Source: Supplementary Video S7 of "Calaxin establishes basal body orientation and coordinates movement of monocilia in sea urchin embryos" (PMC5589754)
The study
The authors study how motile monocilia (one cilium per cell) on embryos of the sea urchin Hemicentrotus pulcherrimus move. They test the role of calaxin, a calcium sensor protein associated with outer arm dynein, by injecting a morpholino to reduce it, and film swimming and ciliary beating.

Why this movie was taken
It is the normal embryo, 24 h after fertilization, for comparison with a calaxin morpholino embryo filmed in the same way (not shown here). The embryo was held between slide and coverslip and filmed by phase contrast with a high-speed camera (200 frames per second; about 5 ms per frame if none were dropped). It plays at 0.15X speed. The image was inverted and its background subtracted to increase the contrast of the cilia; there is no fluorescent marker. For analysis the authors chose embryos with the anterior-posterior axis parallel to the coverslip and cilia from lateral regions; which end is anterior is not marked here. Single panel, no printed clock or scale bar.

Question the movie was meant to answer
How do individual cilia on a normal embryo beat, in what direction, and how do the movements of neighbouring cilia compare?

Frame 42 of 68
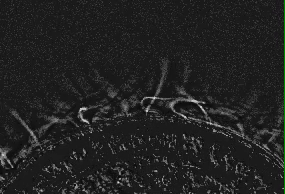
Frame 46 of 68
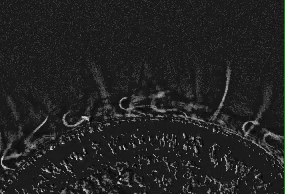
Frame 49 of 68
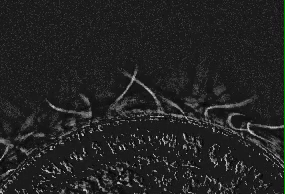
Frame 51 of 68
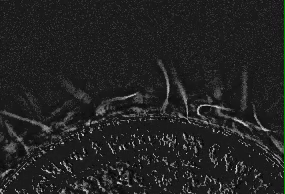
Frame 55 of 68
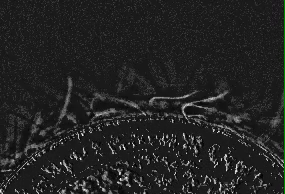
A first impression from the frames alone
One cilium beats twice at about 75 ms, then takes about 105 ms for its next cycle, with the extra time spent low in recovery. By eye, this cilium passes vertical at frame 14, at frame 29, between frames 43 and 45, and at frame 65. The intervals are about 15, 15 and 21 frames. Its base sits at the same place each time. Over the same frames its two flanking cilia keep intervals of about 17-18 frames, so dropped frames cannot explain the long cycle. The upright part of the stroke is not much slower. The delay lies between frame 48, when the shaft is low downstream, and frames 60-61, when it reappears leaning upstream. That is about 12 frames, against 7-8 in the two earlier cycles. In the earlier cycles the flanking cilia swept when this one was entering or midway through recovery. In the long cycle they swept at frames 53-54, when it should have been finishing recovery. A possible reading is that their downstream flow opposed its return or held off its power stroke, a phase-dependent delay that the notes do not describe. A spontaneous pause is equally possible.

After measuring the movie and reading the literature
One cilium occasionally takes a longer beat
In two films of normal sea urchin embryos, 2 of 32 measured beats (in 2 of 9 cilia) lasted about 100 ms instead of about 80 ms, with the extra time falling between power strokes; why is untested, and the timing of neighbouring cilia did not explain it.

Sea urchin embryos carry one motile cilium per cell. The first reader saw a cilium beat twice quickly and then slowly, and suggested that flow from its neighbours held it back. That cause cannot be tested in these movies, and the measurements that bear on it go against it.

The slow beat is real. The same cilium, from the same base, passes vertical at frames 14, 29, 44 and 65, with no hidden stroke. Fitted cycles are 14.2, 15.9 and 20.1 frames, about 71, 80 and 100 ms. Frames are not repeated and the flanking cilia do not lengthen then.

It is less exceptional than claimed. Flankers range from 15.1 to 18.4 frames, and 20 cycles of six other cilia from 14.4 to 19.0; the focal cilium's average equals theirs, 16.7. Only 1 of 23 cycles in this movie is that long. Noise with the spread of the others would produce one 15% of the time, but only 5% if the spread is taken within each cilium. So this may be an unusually irregular cilium; three cycles cannot settle that.

In S4, 1 of 9 cycles, in 1 of 2 cilia traced, is similarly long: 19.6-20.5 frames depending on processing. There the shaft is seen to stay nearly straight and low downstream for about five extra frames before recovery. In S7 the shaft is hidden, and a fixed-angle measure shows the low gap growing gradually, 10.3, 12.5, 16.3 frames, not jumping once. Ordinary cycles also vary mainly outside the sweep, partly because the sweep is brief. This favours graded noise over a special pause.

Neighbour timing did not explain it. Neighbours' strokes came progressively later in the focal cycle, but two short cycles produce that automatically. Other pairs at similar phase had ordinary cycles, and length showed no relation to phase (R2 0.03, p 0.59, 33 dependent pairs). In S4 an upstream neighbour swept at phase 0.52 and 0.49 in normal cycles and 0.41 in the long one. A weak effect could still be missed.

The paper's text, four main figures, supplement text and Fig. S5 report no individual intervals. Irregular intervals, with noise greatest near the end of the power stroke, are known in Chlamydomonas. What remains is a small sea urchin example: 2 long cycles among 32. Whether they form a separate class needs long recordings of single cilia.

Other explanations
1. Neighbour strokes at an opposing phase delayed S (the reader's idea): ~10%. For: L2 and R swept 3.5-3.7, 6.8-7.6, then 9.0-10.1 frames after S as S cycles went 14.2, 15.9, 20.1. Against: this trend follows arithmetically from S's two short cycles; other pairs with neighbour strokes at phase 0.42-0.68 had cycles of 15.1-18.4 frames, and S itself had 15.9 with R at 0.46; cycle length on neighbour phase R2 0.03, p 0.59 (33 non-independent pairs); in S4 a resolved upstream cilium swept at phase 0.52 and 0.49 in normal cycles and 0.41 in the long one. Only one S4 neighbour was measured, and a weak effect would be missed in this sample.
2. A distinct regulated hold at the end of the effective stroke: ~12%. For: similar size and place in two movies; S4 shaft visibly held; 5% tail on within-cilium spread. Against: one event per movie; graded low gaps in S (10.3, 12.5, 16.3); ordinary cycles also vary in this part; no calcium data.
3. Two cilia mistaken for one: ~2%. Same base and sequence in all frames.
4. Dropped or repeated frames: <1%. Flankers do not lengthen; no duplicates. S4 triplicates each frame uniformly through the event.

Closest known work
Nearest: PMC7616081 (passages opened): in Chlamydomonas flagella, interbeat intervals fluctuate and waveform noise is greatest at power-to-recovery transitions. Same kind of irregularity and similar place in the beat; differs in organism, two flagella of one cell, and very long records. Left as new: only that single long cycles occur in normal sea urchin embryo monocilia (2 of 32 cycles).
PMC3973360 (passages opened): phase slips, synchrony weakest at the power-to-recovery transition; the slipping flagellum beats faster with a smaller envelope, here the cycle is longer.
PMC4113993 (passages opened): separate Volvox cells coupled by flow, with noise and slips depending on spacing; here no spacing test.
PMC4528573 (passages opened): recurrent collective phase defects in Volvox waves, not one cilium's long cycle.
PMC10556628 (abstract only): model of nonreciprocal coupling.
Searches found no sea urchin embryo paper on single-cycle irregularity, but cover only titles and abstracts of open papers; older sea urchin cilia work may be missed.

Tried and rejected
A first automatic fit mislocated S, L2 and R beats (S 15.6/13.1/21.0, near-background scores) and was replaced by a check. I suspected that the upright cilium of frame 44 was the more-left one of frames 8 and 26; base positions rejected this. Kymographs mixed overlapping cilia. A left-edge cilium (L1) seemed to vary from 18 to ~21 frames by eye, but is too blurred and near the edge to count; if real it would be another long cycle. The S4 neighbour first read by eye was re-measured. S4 focal crossings differ by up to 1 frame between two processings (64.0 or 63.0), so its long cycle is 19.6-20.5 and the following one 16.1-17.6.

